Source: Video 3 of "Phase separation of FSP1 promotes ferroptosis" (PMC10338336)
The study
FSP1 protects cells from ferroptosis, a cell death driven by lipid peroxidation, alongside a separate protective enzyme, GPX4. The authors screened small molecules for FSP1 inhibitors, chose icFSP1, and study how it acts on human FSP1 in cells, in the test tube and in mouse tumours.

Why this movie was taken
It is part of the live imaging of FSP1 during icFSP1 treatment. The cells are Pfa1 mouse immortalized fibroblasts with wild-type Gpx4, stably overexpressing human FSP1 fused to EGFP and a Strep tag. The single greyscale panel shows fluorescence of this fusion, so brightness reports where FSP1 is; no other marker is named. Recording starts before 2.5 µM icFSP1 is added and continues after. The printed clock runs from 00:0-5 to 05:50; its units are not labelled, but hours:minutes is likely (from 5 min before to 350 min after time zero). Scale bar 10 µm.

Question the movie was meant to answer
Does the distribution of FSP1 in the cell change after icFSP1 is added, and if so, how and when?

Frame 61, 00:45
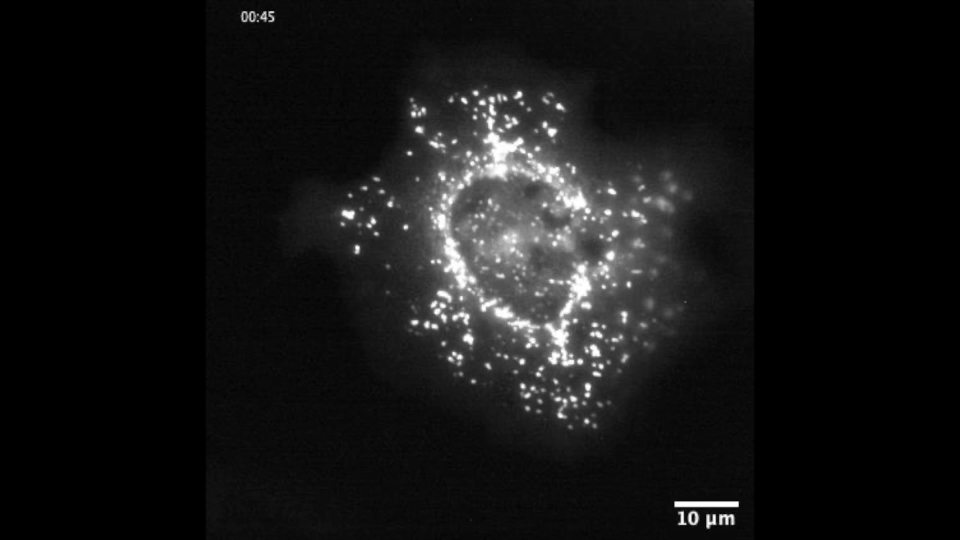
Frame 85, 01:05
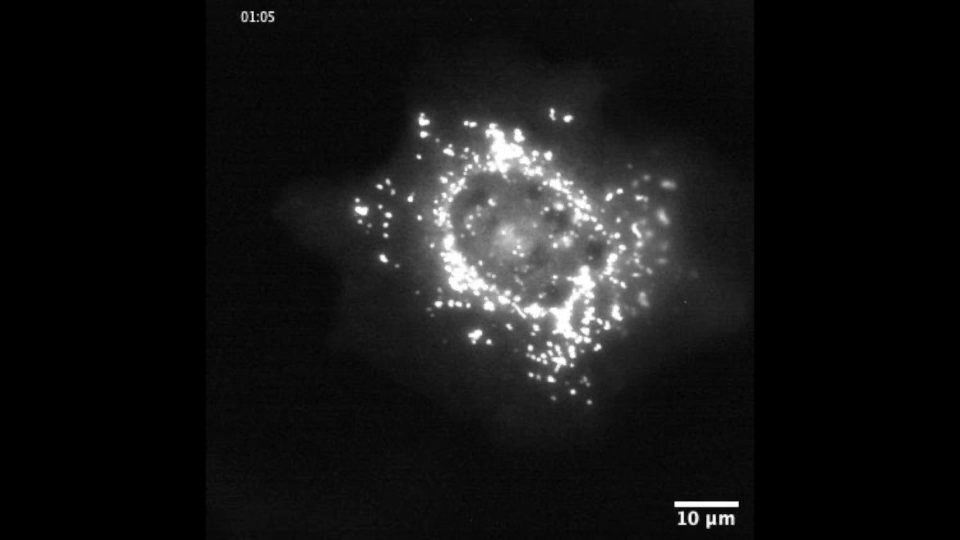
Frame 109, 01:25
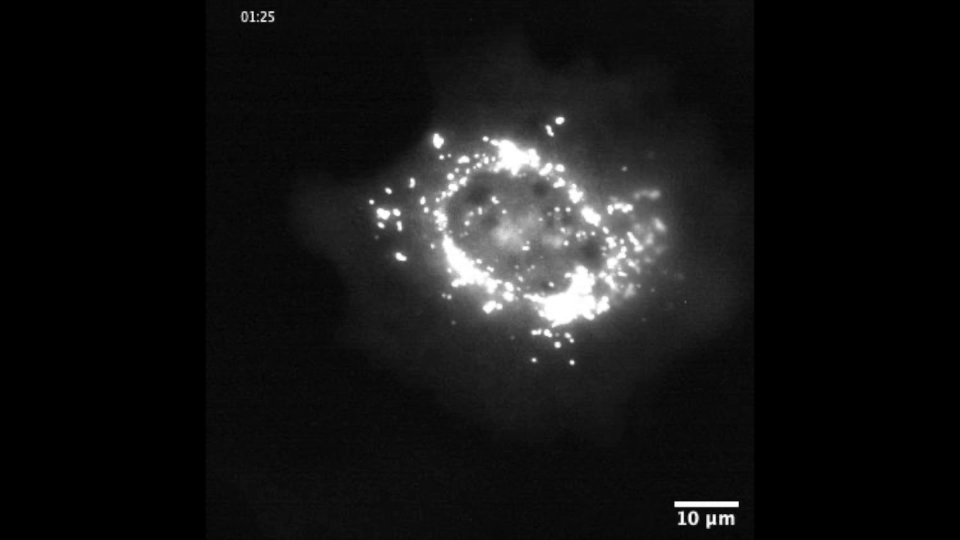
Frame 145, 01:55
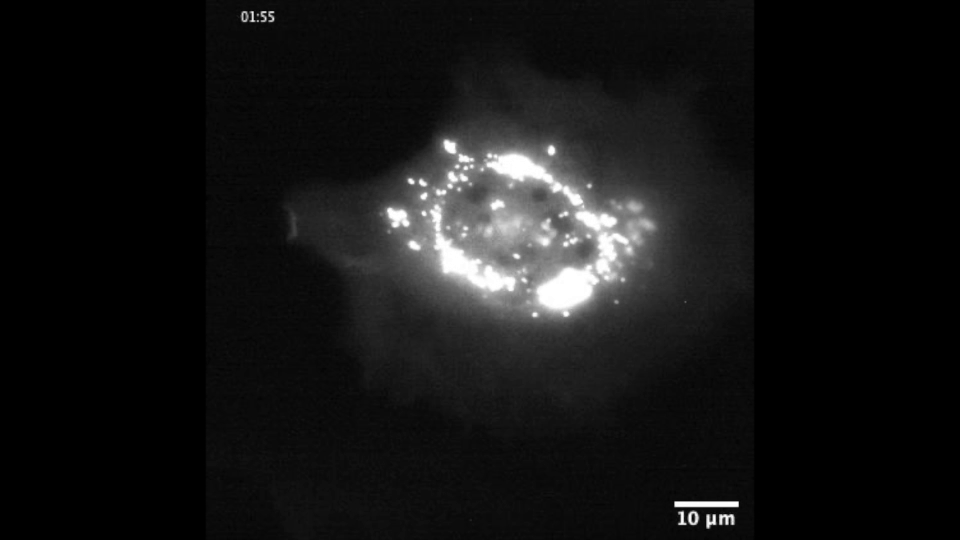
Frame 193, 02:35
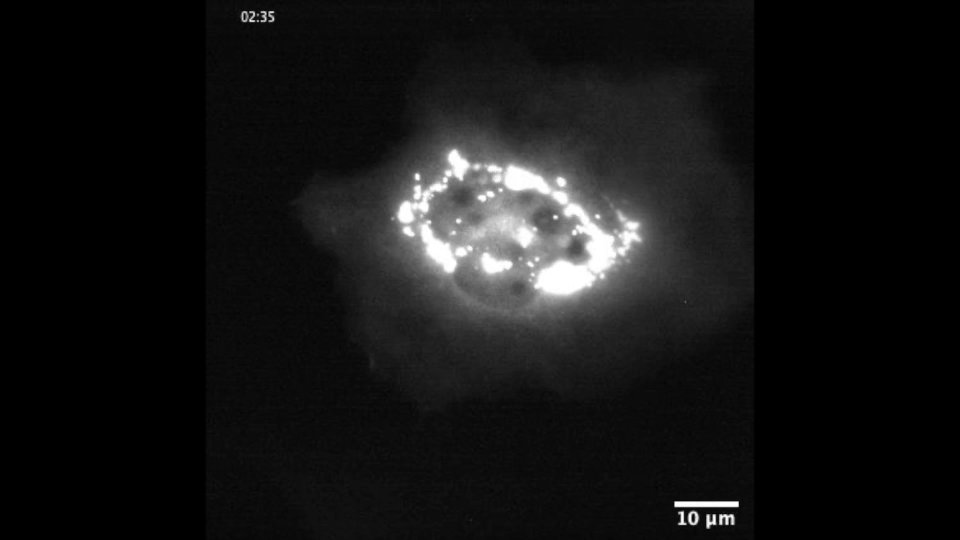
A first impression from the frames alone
Two separate FSP1 bodies travel inward side by side, as if carried by one moving sheet. Seen: two outlying bodies about 6 µm apart keep nearly the same spacing while both move about 7 µm toward the nucleus at about 0.25 µm/min, with only slight narrowing at the end. Inference: separate motor-driven cargoes would normally move in bursts, out of step, and converge on one centre. Near-parallel, equal motion instead suggests passive carriage by a shared material such as actin cortex or retracting ER. The notes report this travel but not the constant spacing, which bears directly on the unresolved transport mechanism. Two bodies at 5-10 min sampling is thin evidence.

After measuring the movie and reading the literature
Two FSP1 droplets drift inward side by side
In one icFSP1-treated cell, two neighbouring FSP1 droplets, and groups of droplets on three of the four sides examined, creep toward the nucleus together at a few tenths of a micrometre per minute or less, but whether a shared material or separate motors move them is untested.

What moves the bodies is untested: the movie has no actin, ER or microtubule marker and no cytoskeletal drug. The one available test for coupling between neighbours, beyond a shared inward trend, was negative.

The motion itself is real. Two small FSP1 bodies below the nucleus travel 7.2 and 8.0 µm inward in the claimed half hour, with no stopped step, while their spacing goes from 6.0 to 4.9 µm. It had widened from 5.0 to 6.3 µm beforehand, so a rigid sheet is excluded. The nucleus is almost still in this window, so stage drift is not the cause.

The pair belongs to a larger pattern in this one cell. Ten-micrometre patches of bodies keep their arrangement over five minutes better than flipped controls in 33 of 33 tests, some by small margins. After removing whole-cell shifts, two patches below and one above converged on the nucleus in 30 of 30 patch-intervals. The left side moved inward more slowly in 8 of 8 tests. The right side did not clearly move inward. The claim therefore covers three of four sides. The paper says condensates "freely moved around" and, in what I read, does not mention this shared direction.

Smooth carriage and many independent bodies heading for the nucleus both fit. Neighbours agree in direction, but removing a smooth trend leaves no positive residual correlation. Correlated steps between patches mostly vanished after drift removal. The argument that motor cargoes must converge on one centre is weak, since bodies dock at several places around the nucleus.

Two outlying pairs could be inspected at about 5 s sampling in the FRAP movies, and they split. In Video 6 a pair 2.2-2.4 µm apart creeps 1.8-1.9 µm together, though step correlation is only 0.37 and it lies at a process tip that may be retracting. In Video 5 a pair creeps unequally, and one body then appears to hop about 1.6 µm alone; its identity is inferred. Most bodies followed there barely moved (median 0.19 µm of 21). Videos 1, 2 and 4 were viewed but not measured.

I put bulk carriage and averaged motor steps at about 40% each. Condensates riding actin (PMC6624021) and cytoplasm moving as a gel with bursts (PMC7759381) are known, so this is a new case of a known kind. The deciding test is seconds-rate imaging of many cells with cytoskeletal and ER markers and drugs.

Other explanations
1) Independent short motor steps toward the nucleus, averaged over 5 min. FOR: no residual neighbour correlation; in Video 5 one bright body creeps ~0.5 µm in ~75 s, then disappears as an equally bright one appears ~1.6 µm further in within one or two images, while its neighbour ~3 µm away creeps ~0.9 µm without a hop. One event; identity inferred. Bodies dock at several perinuclear sites, so convergence on one centre is not required of motors. AGAINST: 0 of 12 stopped steps in the pair; no long run in the Video 6 pair. 0.4.
2) Retraction of the cell edge. AGAINST in the main movie: silhouette moves with the nucleus (early interval only) and the lower edge recedes less than the bodies by eye. Live possibility for the Video 6 pair at a process tip. 0.12 for the main movie.
3) Stage drift or focus. AGAINST: nucleus still in the window; opposite sides move oppositely. It does contaminate earlier raw steps. 0.03.
4) Mis-tracking. AGAINST: both bodies are isolated; one coordinate error found and corrected. 0.03.
5) Outer bodies dissolving while inner ones grow. AGAINST: A and B individually persist. 0.02.

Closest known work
Nearest opened: PMC6624021 (passages). LAT signalling condensates move radially, and their speed follows actin flow when they contain actin-binding components. Same: condensates moving toward a centre with a network. Differs: T-cell synapse membrane, actin imaged, clutch identified. 
PMC7759381 (passages): microtubules, ER, F-actin and organelles co-move as a deforming gel, with saltatory movement superimposed. Same: collective motion plus bursts. Differs: frog egg extract, up to 7 µm/min, no condensates. 
PMC10338336 (source; passages and figures opened): same movie, reports movement and fusion. 
PMC4714978 (abstract only): centripetal flow of actin arcs. PMC3216988 (abstract only): stress granules coalesce near the nucleus, with complete formation depending on microtubules. 
Left as new: a measured shared inward drift of FSP1 bodies in one cell, mechanism unknown.

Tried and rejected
A low-threshold detector (about 950-1,750 spots per image) matched noise and found no flow; replaced by one finding about 80-340 bodies. A's first coordinate at 01:15 fell on another body; corrected. Raw patch step correlation 0.39 fell to 0.16 after nucleus subtraction, so it is not used as support. The first Video 6 tracks of P and Q jumped to the same wrong object; redone. A third Video 6 track jumped 4.9 px and is not used. Video 5 automatic tracks contained swaps; the outlying pair was re-inspected. My first version said "cell-wide"; narrowed because the right side did not clearly move inward. Searches found no report on transport of FSP1 condensates.

